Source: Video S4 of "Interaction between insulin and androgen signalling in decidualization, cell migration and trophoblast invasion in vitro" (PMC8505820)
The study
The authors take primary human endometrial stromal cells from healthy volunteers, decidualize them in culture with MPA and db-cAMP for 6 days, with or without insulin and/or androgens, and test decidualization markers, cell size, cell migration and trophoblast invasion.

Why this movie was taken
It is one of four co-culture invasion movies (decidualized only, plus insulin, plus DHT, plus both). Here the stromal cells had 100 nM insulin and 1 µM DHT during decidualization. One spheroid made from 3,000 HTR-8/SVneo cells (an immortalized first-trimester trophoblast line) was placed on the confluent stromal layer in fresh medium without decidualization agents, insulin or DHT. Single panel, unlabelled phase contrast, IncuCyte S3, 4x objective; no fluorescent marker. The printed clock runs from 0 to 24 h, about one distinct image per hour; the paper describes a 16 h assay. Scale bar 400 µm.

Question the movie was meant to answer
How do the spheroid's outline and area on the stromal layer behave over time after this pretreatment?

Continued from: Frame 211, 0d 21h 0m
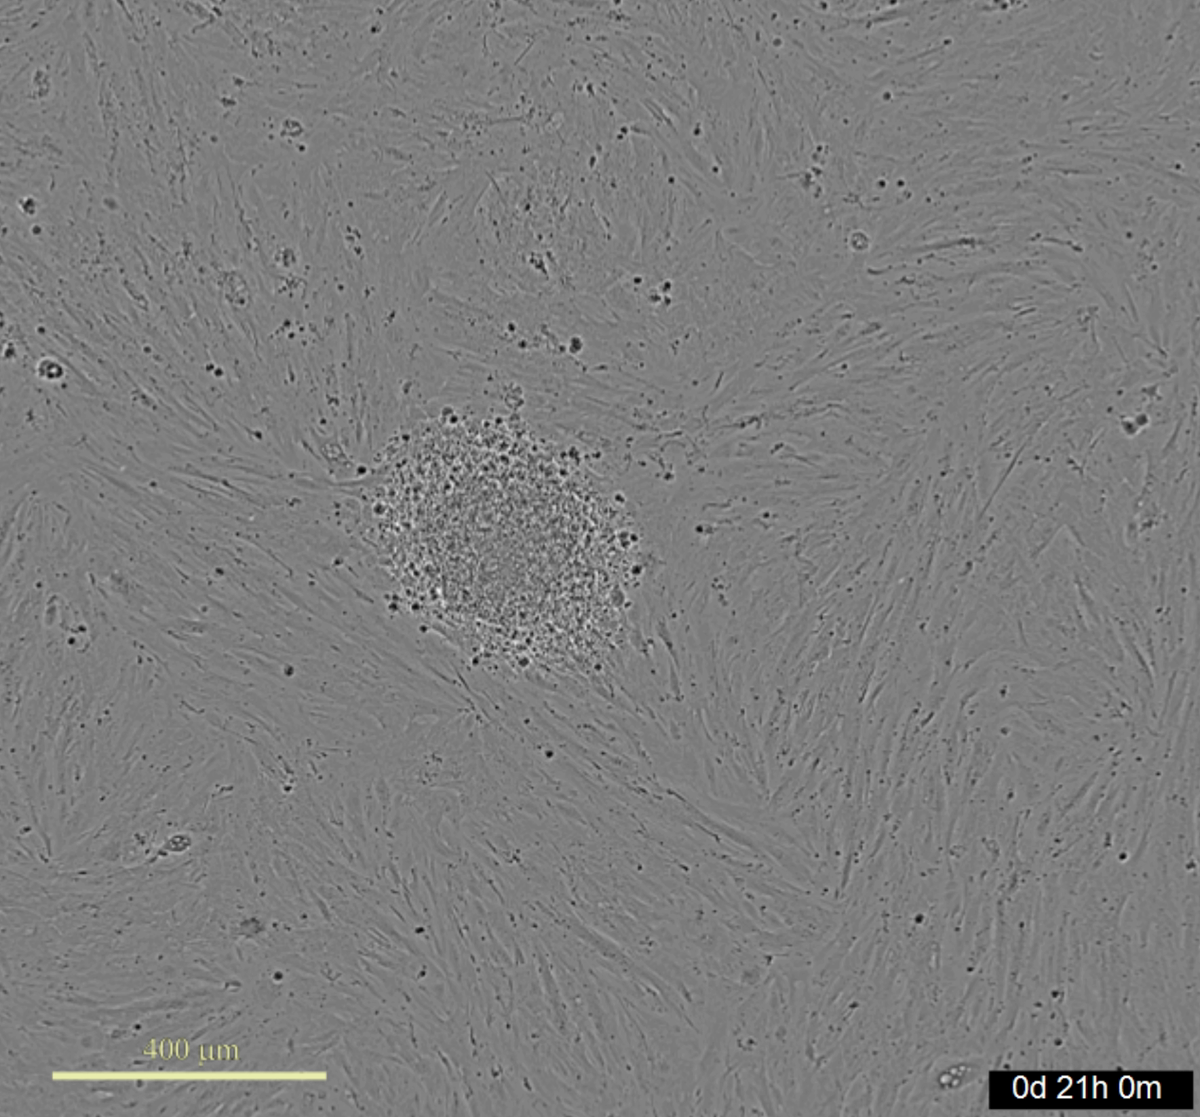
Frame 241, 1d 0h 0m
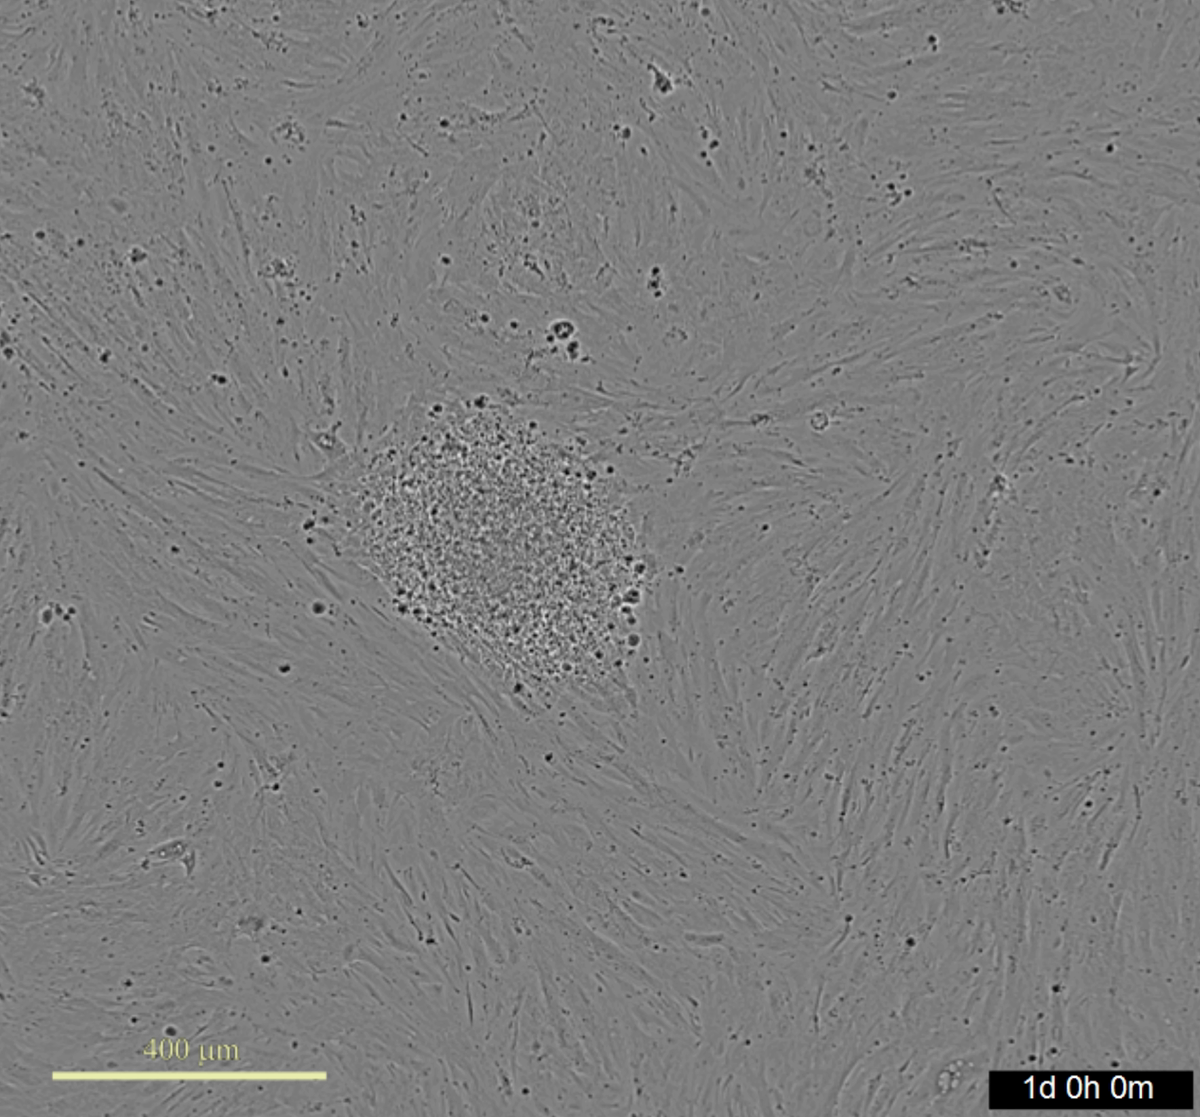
The trophoblasts are still advancing together, and the tall spheroid has become a broad, low patch. Its footprint widened by about another 20–25 µm, to roughly 395–410 µm on average and 450–475 µm along its long axis, mostly by 23 h, with its centre in place and its core now almost evenly grainy. The footprint is now just under three times its starting area, and about half of that gain came after 15 h. A large round body apparently drifted several hundred µm through the field while the patch stayed put, so adhesion is a better explanation than calm medium.

Spreading is uneven: one flank has straightened along an aligned stromal bundle, with fine streaks at its edge, and the long axis still lies parallel to that bundle. This adds to the case for stromal guidance; the bundle may channel cells or resist their crossing. Round bodies remain mainly at the rim, probably blebbing or poorly attached cells.

The stroma shows no gap, so spreading over it and insertion between its cells remain unresolved. This movie alone cannot assign the late onset to insulin or DHT.

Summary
Trophoblast spreading over stroma depends on a balance: cells in the spheroid must stop holding mainly to each other and gain traction on the stroma, which may resist or admit them. For the first two hours the HTR-8/SVneo spheroid was unanchored; it travelled about 1.3 mm over the stroma in the first hour and 110 µm in the second. From 3 h it mostly kept its place relative to stromal landmarks, yet stayed tall and about 235-240 µm wide. From about 9 h trophoblasts moved out at the rim, first in two patches and by 13 h around nearly the whole margin, though blebbing or shed cells may add to this belt. From 14-15 h the core also widened, and the pile sank and spread as one connected mass, reaching a mean width of about 350 µm at 18 h and 395-410 µm at 24 h. Cells moving down from the pile probably supplied this growth, since division is too slow. The stroma opened no visible gap.

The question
The movie answers this clearly for this one spheroid, but only partly for the pretreatment. The outline stayed compact and nearly round until about 8-9 h (0, 3 and 8 h frames). Counting rim cells, its area then rose steadily to about 1.3 times the early value at 11 h, 1.6 at 13 h, 1.8 at 15 h, 2.0 at 16 h and 2.8 at 24 h. A 16 h endpoint therefore catches just over half of the gain, and its value depends on whether the loose rim cells are counted. In the three companion movies, one spheroid each, area passed 1.4 times at about 7 h (decidualized only), 8 h (DHT) and 11 h (insulin), against 12 h here, and at 16 h it was about 3.0, 2.8 and 2.1 times, against 2.0 here. Both insulin-treated layers thus showed later spreading, with or without DHT, but without replicates this is only suggestive. Nor does area distinguish spreading over the stroma from true invasion.

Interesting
First, about 6 h separated apparent anchoring (3 h) from the first outgrowth (9 h), and about 12 h from flattening of the core (15 h). Attachment alone may not suffice; trophoblasts may first need to loosen cell-cell adhesion or build traction. I am confident of the delay, not its cause. Timed E-cadherin and integrin staining, plus blocking antibodies, would test it.

Second, dark branching lines in the stroma turned over for hours, far from the spheroid. In a strip of stroma visible from the start they were sparse at 0 h and roughly doubled by 3 h, and they also increased in the companion movies, so they are not specific to this pretreatment. They may be stromal edges remodelling after the medium change and hormone withdrawal; a change of focus or contrast could add to the count. Actin-labelled stroma without a spheroid, with hormones kept or withdrawn, would test it.

Third, the patch lengthened parallel to the stromal bundles along one flank, from about 1.25 times longer than wide at 11-15 h to 1.35-1.4 at 18-24 h. Aligned stroma may channel trophoblasts or resist their crossing. Confidence is moderate for the alignment and low for the cause, since the first two outgrowths already lay near this axis. Spheroids on aligned versus disordered stroma, with differently labelled cells and confocal sections, would test guidance and show whether trophoblasts enter between stromal cells.

